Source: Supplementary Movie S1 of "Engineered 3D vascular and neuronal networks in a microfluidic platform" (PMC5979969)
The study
The authors grow human ES-derived (H9) motor neuron spheroids together with endothelial cells in collagen gel, in dishes and in microfluidic devices, and test how the two cell types affect each other, with and without flow.

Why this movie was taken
It is a functional test of the vessels made by human iPS-derived endothelial cells co-cultured with motor neuron spheroids, on day 7. Endothelial cells were also seeded in the medium channels beforehand to help create openings into the vessels. Fluorescent 1 µm beads in culture medium were then driven in from the medium channels (syringe pump, 50 µL/min) and filmed by fluorescence microscopy at 20 frames/s for about 10 s. Left panel: beads alone, white. Right panel, labelled "With neuronal network": beads in blue, Tuj1 (neuronal βIII-tubulin) in green. No endothelial marker is labelled. Tuj1 is described as an immunostain on fixed cells, so the green may be a still overlay; this is not stated. No clock or scale bar is visible in the frames supplied; playback speed is unknown.

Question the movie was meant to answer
Where do the beads go in the co-culture, do they move, and how do their positions relate to the neurons?

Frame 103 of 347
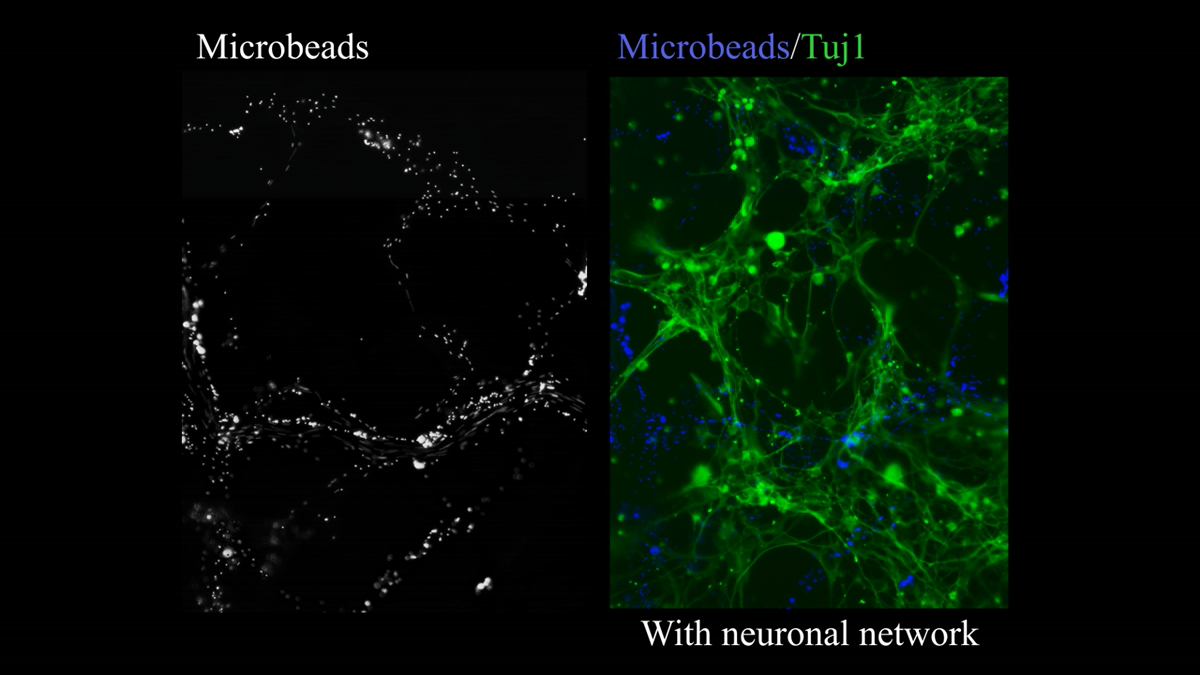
The system is a day-7 co-culture in collagen, where iPS-derived endothelial cells should have assembled into hollow, branching tubes while motor neuron spheroids sent neurites through the same gel. The endothelium carries no label, so the beads have to reveal the lumens: pumped medium should carry 1 µm beads through any tube that is open and connected to the channels, whereas dense collagen or a closed cord should largely keep them out.

At least one such route already appears open and perfused. Beads trace a long, curving trunk with side branches and leave large areas of gel between them almost empty, as expected if vessel walls confine them. Within the trunk, many beads are smeared into streaks parallel to its course, probably because they move during the exposure; one frame cannot give their direction. Round beads and bright clumps beside the streaks are probably slow or stuck to the wall, and sparser branches with mostly round beads may be poorly perfused or blind-ended.

Tuj1 shows neurites bundled into a dense mesh around cell bodies. The bead paths cross this mesh and locally overlap it but do not generally follow its bundles, so vessels and neurites seem to form separate, interwoven networks. This projection cannot show whether they touch in depth.

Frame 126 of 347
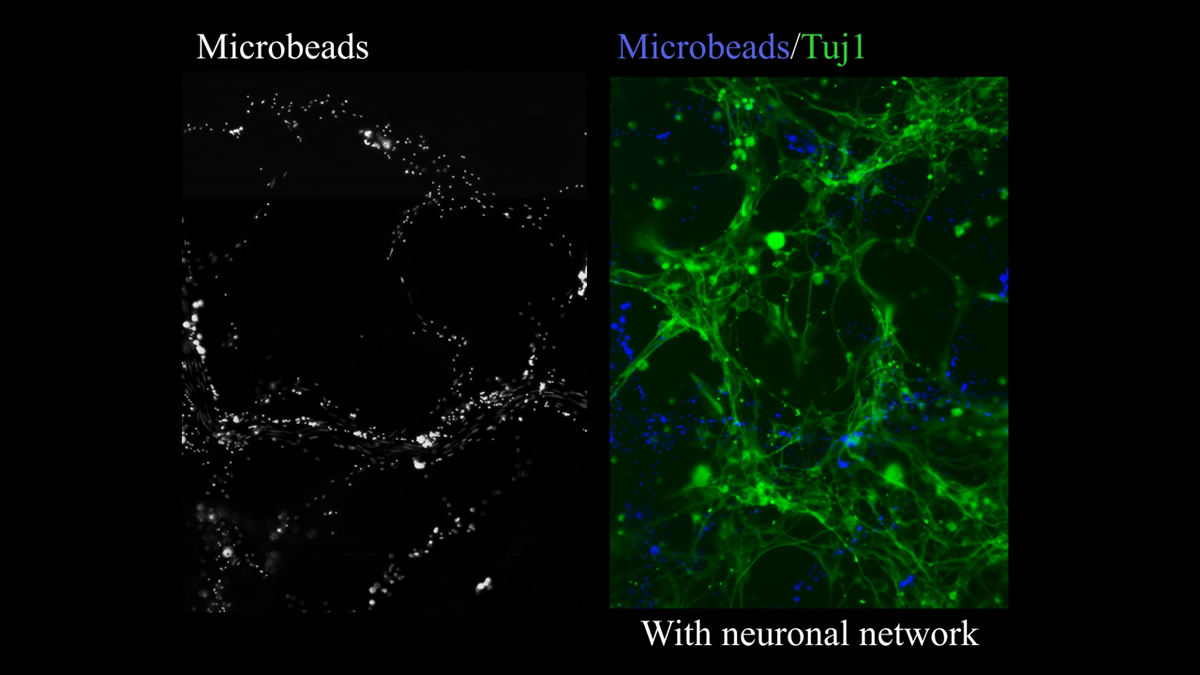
The endothelial tubes carry a sustained, one-way flow. Streaks in the main trunk pass down its left-hand limb, round the bend and along the horizontal stretch away from it, while bright clumps beside them stay put, as expected for beads stuck to the wall or trapped. The large gel areas stay almost free of beads, so no obvious leak develops over this short interval.

A thin branch linking the bead-rich upper vessel to the trunk region is also perfused, and beads climb it toward the upper vessel. They pass its narrowest stretch nearly in single file and as longer streaks, but look rounder and more crowded on either side. That fits one volume of fluid speeding up through a constricted lumen and slowing where it widens, driven by higher pressure at the lower end.

My suggestion that branches with round beads may be blind-ended therefore does not hold for this upper vessel, whose beads move steadily along it and are just slow. The Tuj1 network is unchanged, as expected for a still overlay, so it shows no neuronal response.

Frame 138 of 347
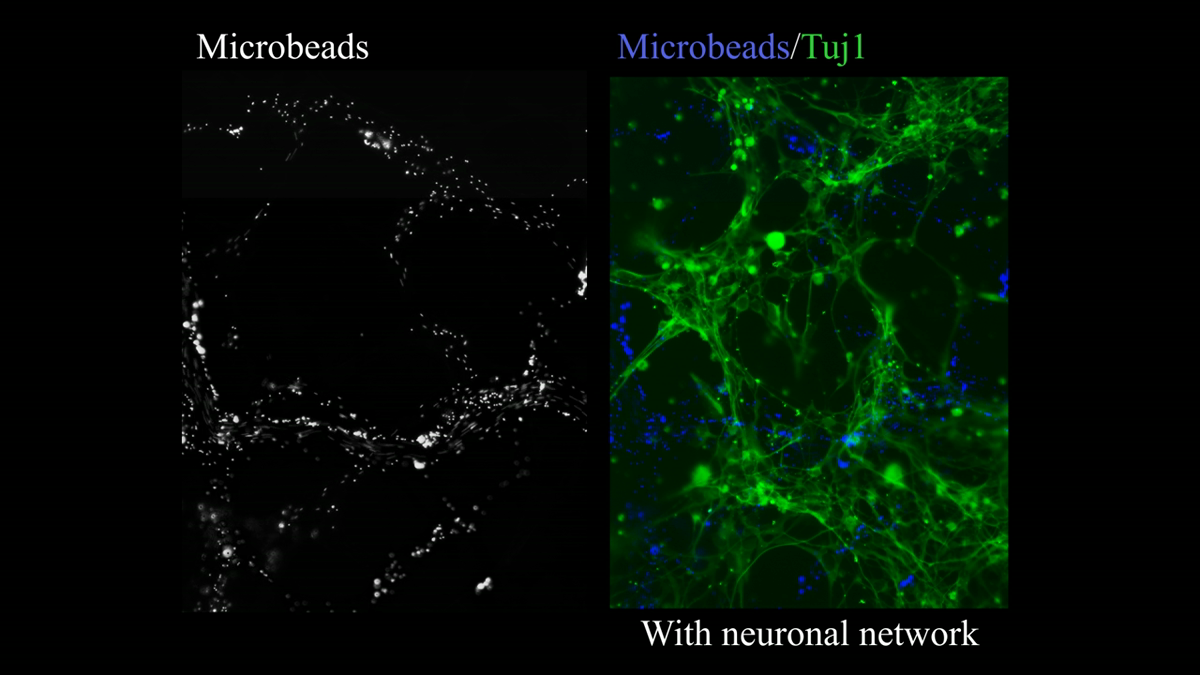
The endothelial network is perfused continuously but very unevenly, as expected if each branch's flow depends on its width, length and openings. In the trunk, faint streaks keep moving alongside a row of round beads near one edge that stays in place. Those beads are probably stuck to the endothelium or held in the slowest fluid at the wall, while others pass in mid-lumen.

The sparse side branch at the trunk's lower edge is also open, and its beads climb slowly along the same narrow path toward the trunk. Farther below, several round, partly defocused beads creep a short way along their own vessel, also toward the trunk, while a nearby bright clump stays fixed. This suggests very slow flow in a poorly connected or high-resistance branch, although slight gel movement is possible.

The thin upper link now has a bead-free gap at its narrowest stretch. Beads still lie on both sides, so sparse single-file arrival explains this better than vessel closure.

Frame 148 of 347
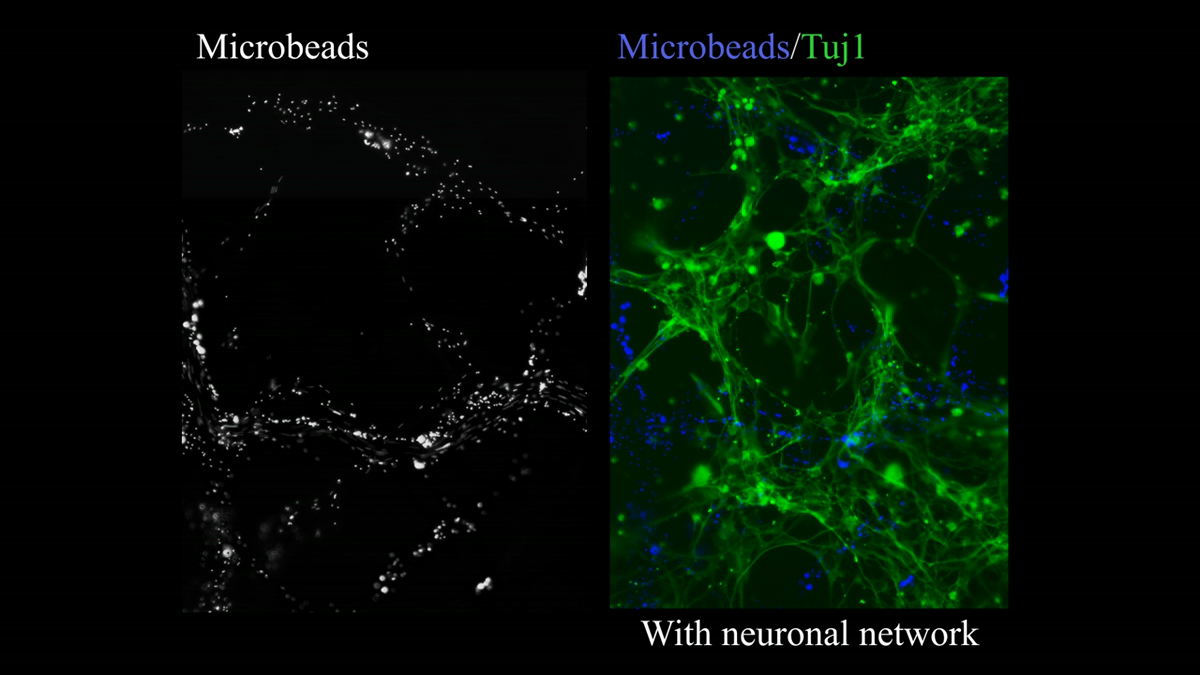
The thin link works as a shunt, still carrying fluid up into the upper vessel. A pair of beads on its lower side enters the narrow stretch that was empty, stretches into streaks and takes bigger steps as it climbs. This continued passage rules out closure and fits fluid accelerating through a constriction, driven by higher pressure at its lower end.

The defocused beads in the lower vessel creep farther toward the trunk, while the neighbouring clump stays fixed. Continued one-way motion favours very slow flow over the gel movement I suggested earlier.

The trunk remains perfused in the same direction, with streaks passing its stationary edge beads. In the lower side branch, sparse beads climb toward the trunk, so this tube brings fluid to it rather than draining it. Tuj1 is unchanged, so the movie still shows only where neurites lie relative to flow.

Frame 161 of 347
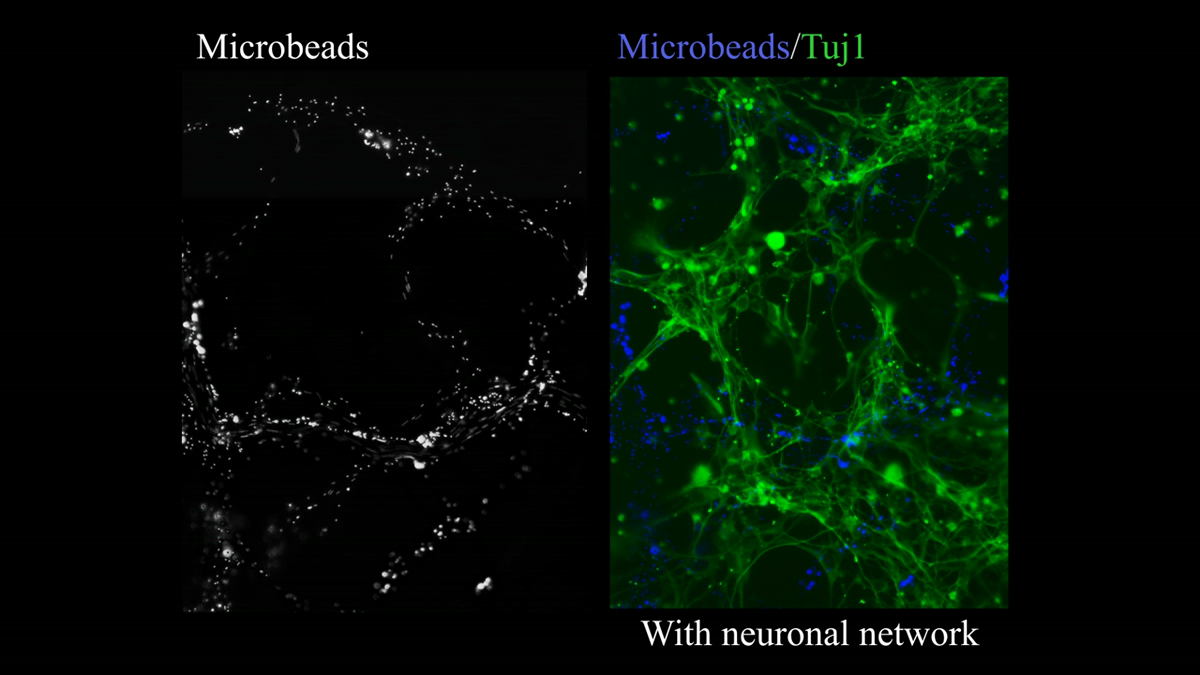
The upper vessel is fed through at least two narrow tubes, so this endothelium has built parallel paths rather than one trunk with dead ends. In the thin link, a fresh group of beads leaves the curved lower side and stretches into streaks as it climbs through the narrow part, while the beads ahead also move upward.

A second thin branch, on the left, does the same. A streak rises along it and reaches the upper vessel's underside, where most beads are round and slower, as expected if fast, narrow inflows enter a wider lumen. Pressure is therefore probably lower in the upper vessel. That vessel drains away from both inlets: beads run down its right-hand arm toward a bright clump, and others leave by a second arm that climbs out of the field. A side branch of the trunk sends beads up to the same clump, so the two flows appear to share an exit there.

The trunk's lower branch now carries a nearly continuous bead line up to the trunk. Whether it joins the trunk or passes over or under it is not yet clear. The Tuj1 pattern is unchanged.

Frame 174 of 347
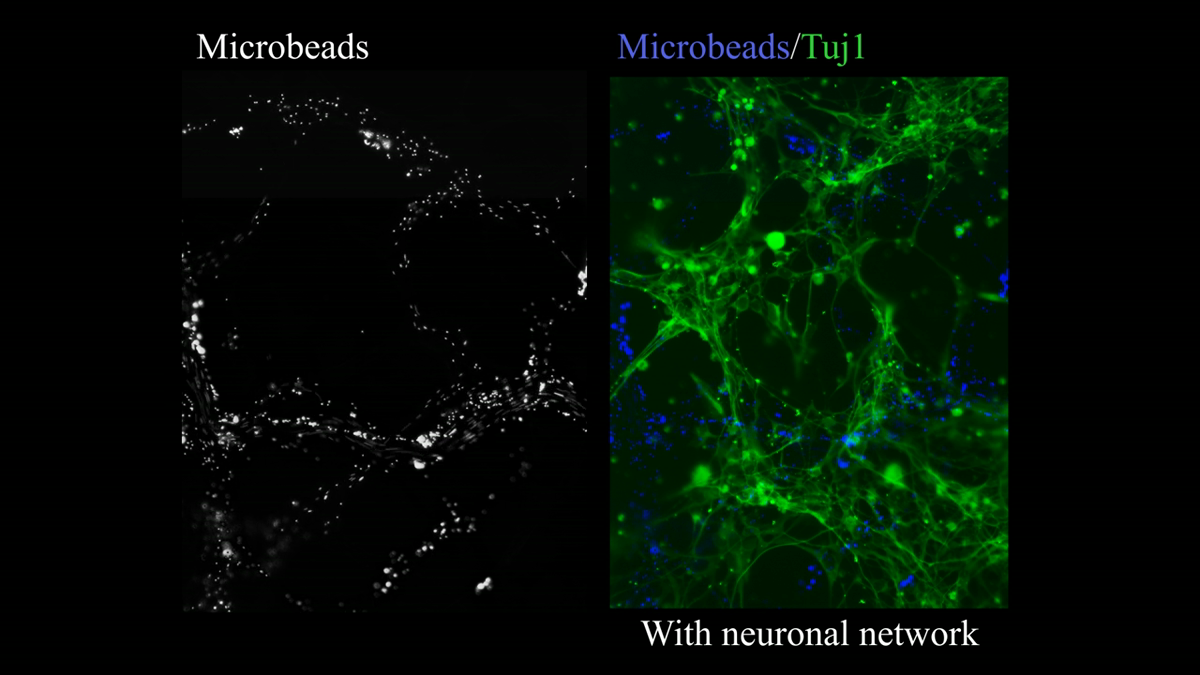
The thin link keeps carrying fluid up from the trunk side, and the same beads now show how its lumen changes along its length. The leading cluster, stretched into streaks a moment ago, rounds up as it nears the upper vessel, while the beads behind it stretch as they enter the narrow part. That supports a constricted endothelial tube opening into a wider one, rather than a change in pump pressure, which should alter both groups alike.

In the upper vessel's right-hand arm, a bead now forms a long streak farther down, toward the bright clump, in line with fast outflow there.

Along the left branch, one streaked group enters the upper vessel and another climbs behind it. Beads pass without a break across the step in background brightness, so the step does not interrupt this feeder. One bead that had crept along the same tube slows almost to a stop beside two fixed beads, while streaks overtake it. It has probably been caught on the endothelium, showing how a stationary group can begin. Trunk flow persists, and Tuj1 is unchanged.

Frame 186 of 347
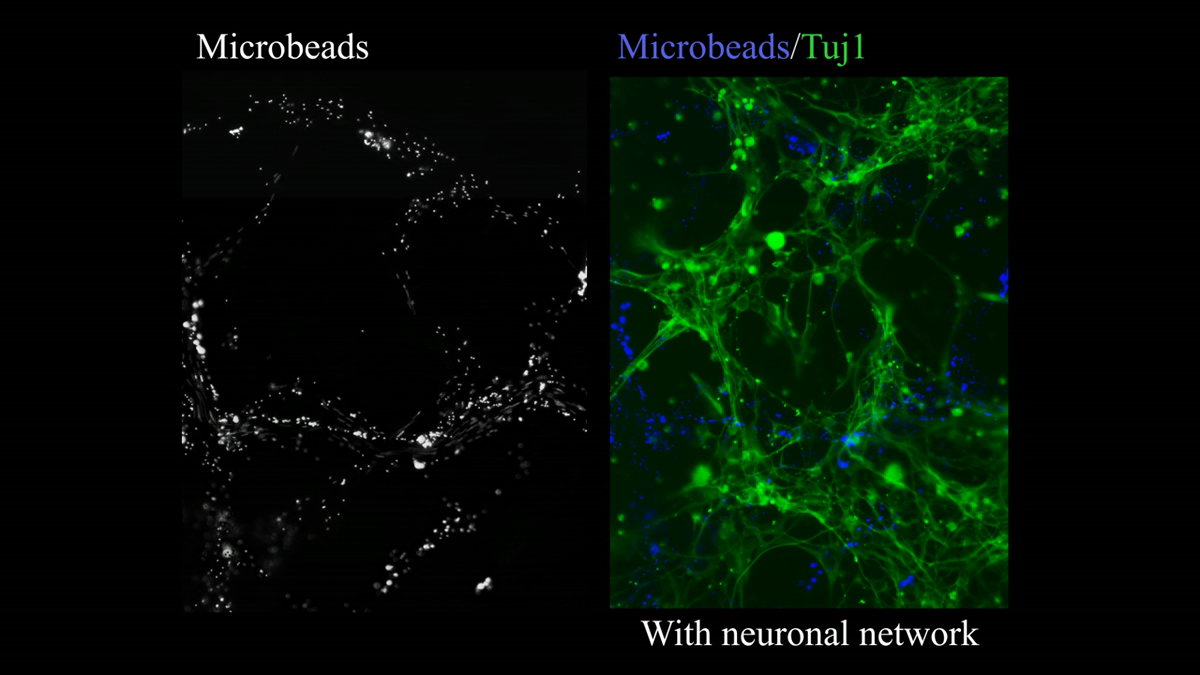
The lower branch carries fluid up to the trunk and apparently past it. Its line of beads thins out as beads move up it, stretch into streaks where they reach the trunk, and reappear on the far side. Those streaks run oblique to the trunk's own, toward the crowded base of the thin link. In slow laminar flow, a joining stream should stay on its own side, so this branch may pass over or under the trunk and feed the link, though one projection cannot exclude a junction.

The upper vessel's right-hand arm again acts as an outlet. A bead creeps down it, then stretches and speeds up toward the bright clump, suggesting a narrowing lumen. Upward flow continues in the thin link. Along the left branch, a streaked group climbs across the background step and nears the upper vessel, so this feeder keeps delivering. Tuj1 is unchanged.

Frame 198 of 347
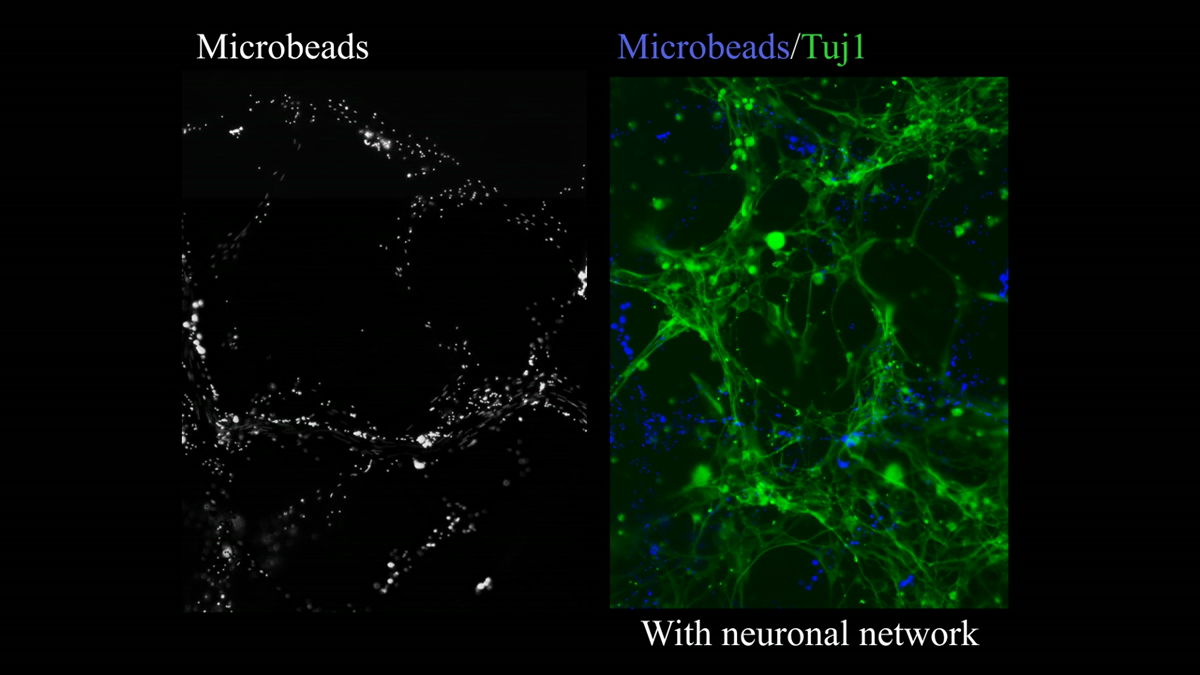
The lower branch keeps delivering fluid to the trunk crossing, now shown by one bright bead (or tight pair) that can be followed along it. It creeps at first, then takes longer steps and stretches into a streak as it nears the trunk, so the endothelial lumen probably narrows there. On the far side, the long oblique streaks move on toward the base of the thin link and become shorter and rounder, as expected on entering a wider space. This favours a crossing that feeds the link, but does not exclude a junction.

In the link, the last streaked beads climb, slow and round up, leaving the constriction empty, while the next beads below keep edging upward. Flow therefore has not stopped; beads simply arrive in groups.

The left feeder keeps delivering, with streaks reaching the upper vessel and a new group following behind. Defocused beads in the lower right of the network still creep toward the trunk. The Tuj1 pattern is unchanged.

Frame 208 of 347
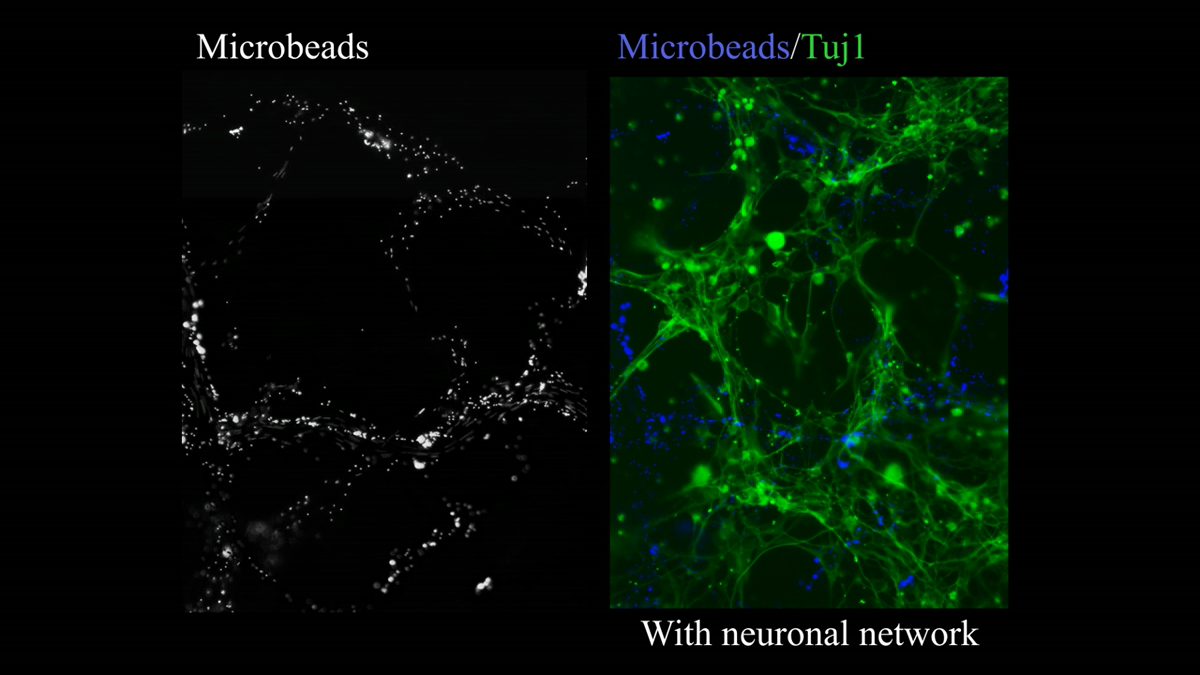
The lower branch now looks more like a separate endothelial tube crossing over or under the trunk than a tributary of it. The bright bead (or tight pair) from the last note can be followed across: it leaves the branch, passes obliquely through the trunk's band as a long streak without being swept along it, and emerges on the far side, where its streak shortens toward the base of the thin link. A shared lumen should have bent that path, so an open junction here is unlikely.

In the link, the next pair creeps into the empty constriction, then stretches and climbs in single file. Another bead farther up only inches forward as the streaked ones close on it, perhaps because it rides in slower fluid near the wall.

Left-branch streaks run in a nearly continuous train up to the upper vessel, which this feeder still supplies. Trunk flow continues, and Tuj1 is unchanged.

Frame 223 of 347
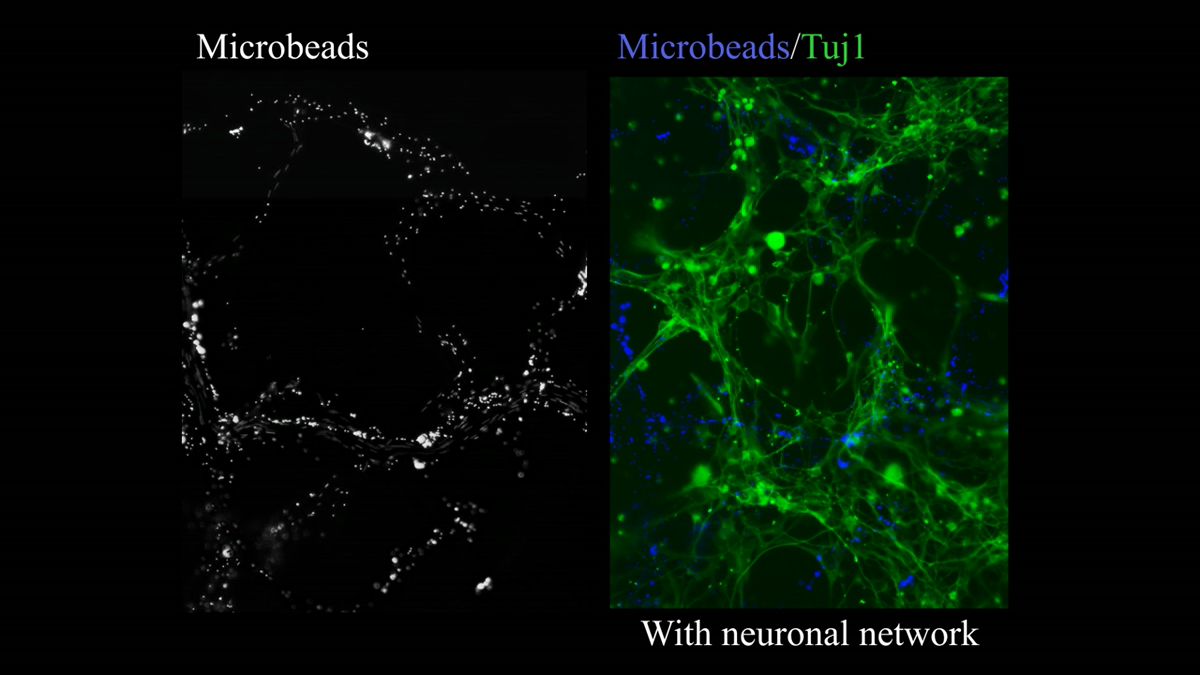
The lower branch seems to run through the gel at a slant, which fits its crossing the trunk at another depth. A blurred group of beads behind it drifts toward the branch and gets somewhat sharper, as if endothelium guided it from an out-of-focus plane into the focal one. Ahead, beads still stretch as they reach the trunk, and oblique streaks still leave the far side. The bright bead that crossed the trunk has now slowed, rounded up and reached the foot of the thin link, so at least part of what the lower branch carries goes into the link.

The left feeder traces a nearly unbroken line of streaks across the background step to the upper vessel's underside.

In the thin link, a pair waiting at the end of the curved approach turns into streaks on entering the empty constriction, and follows slower beads upward. On the trunk's upper edge, beads creep along a short side loop, then streak back toward the trunk. The loop is probably a small bypass. Tuj1 is unchanged.

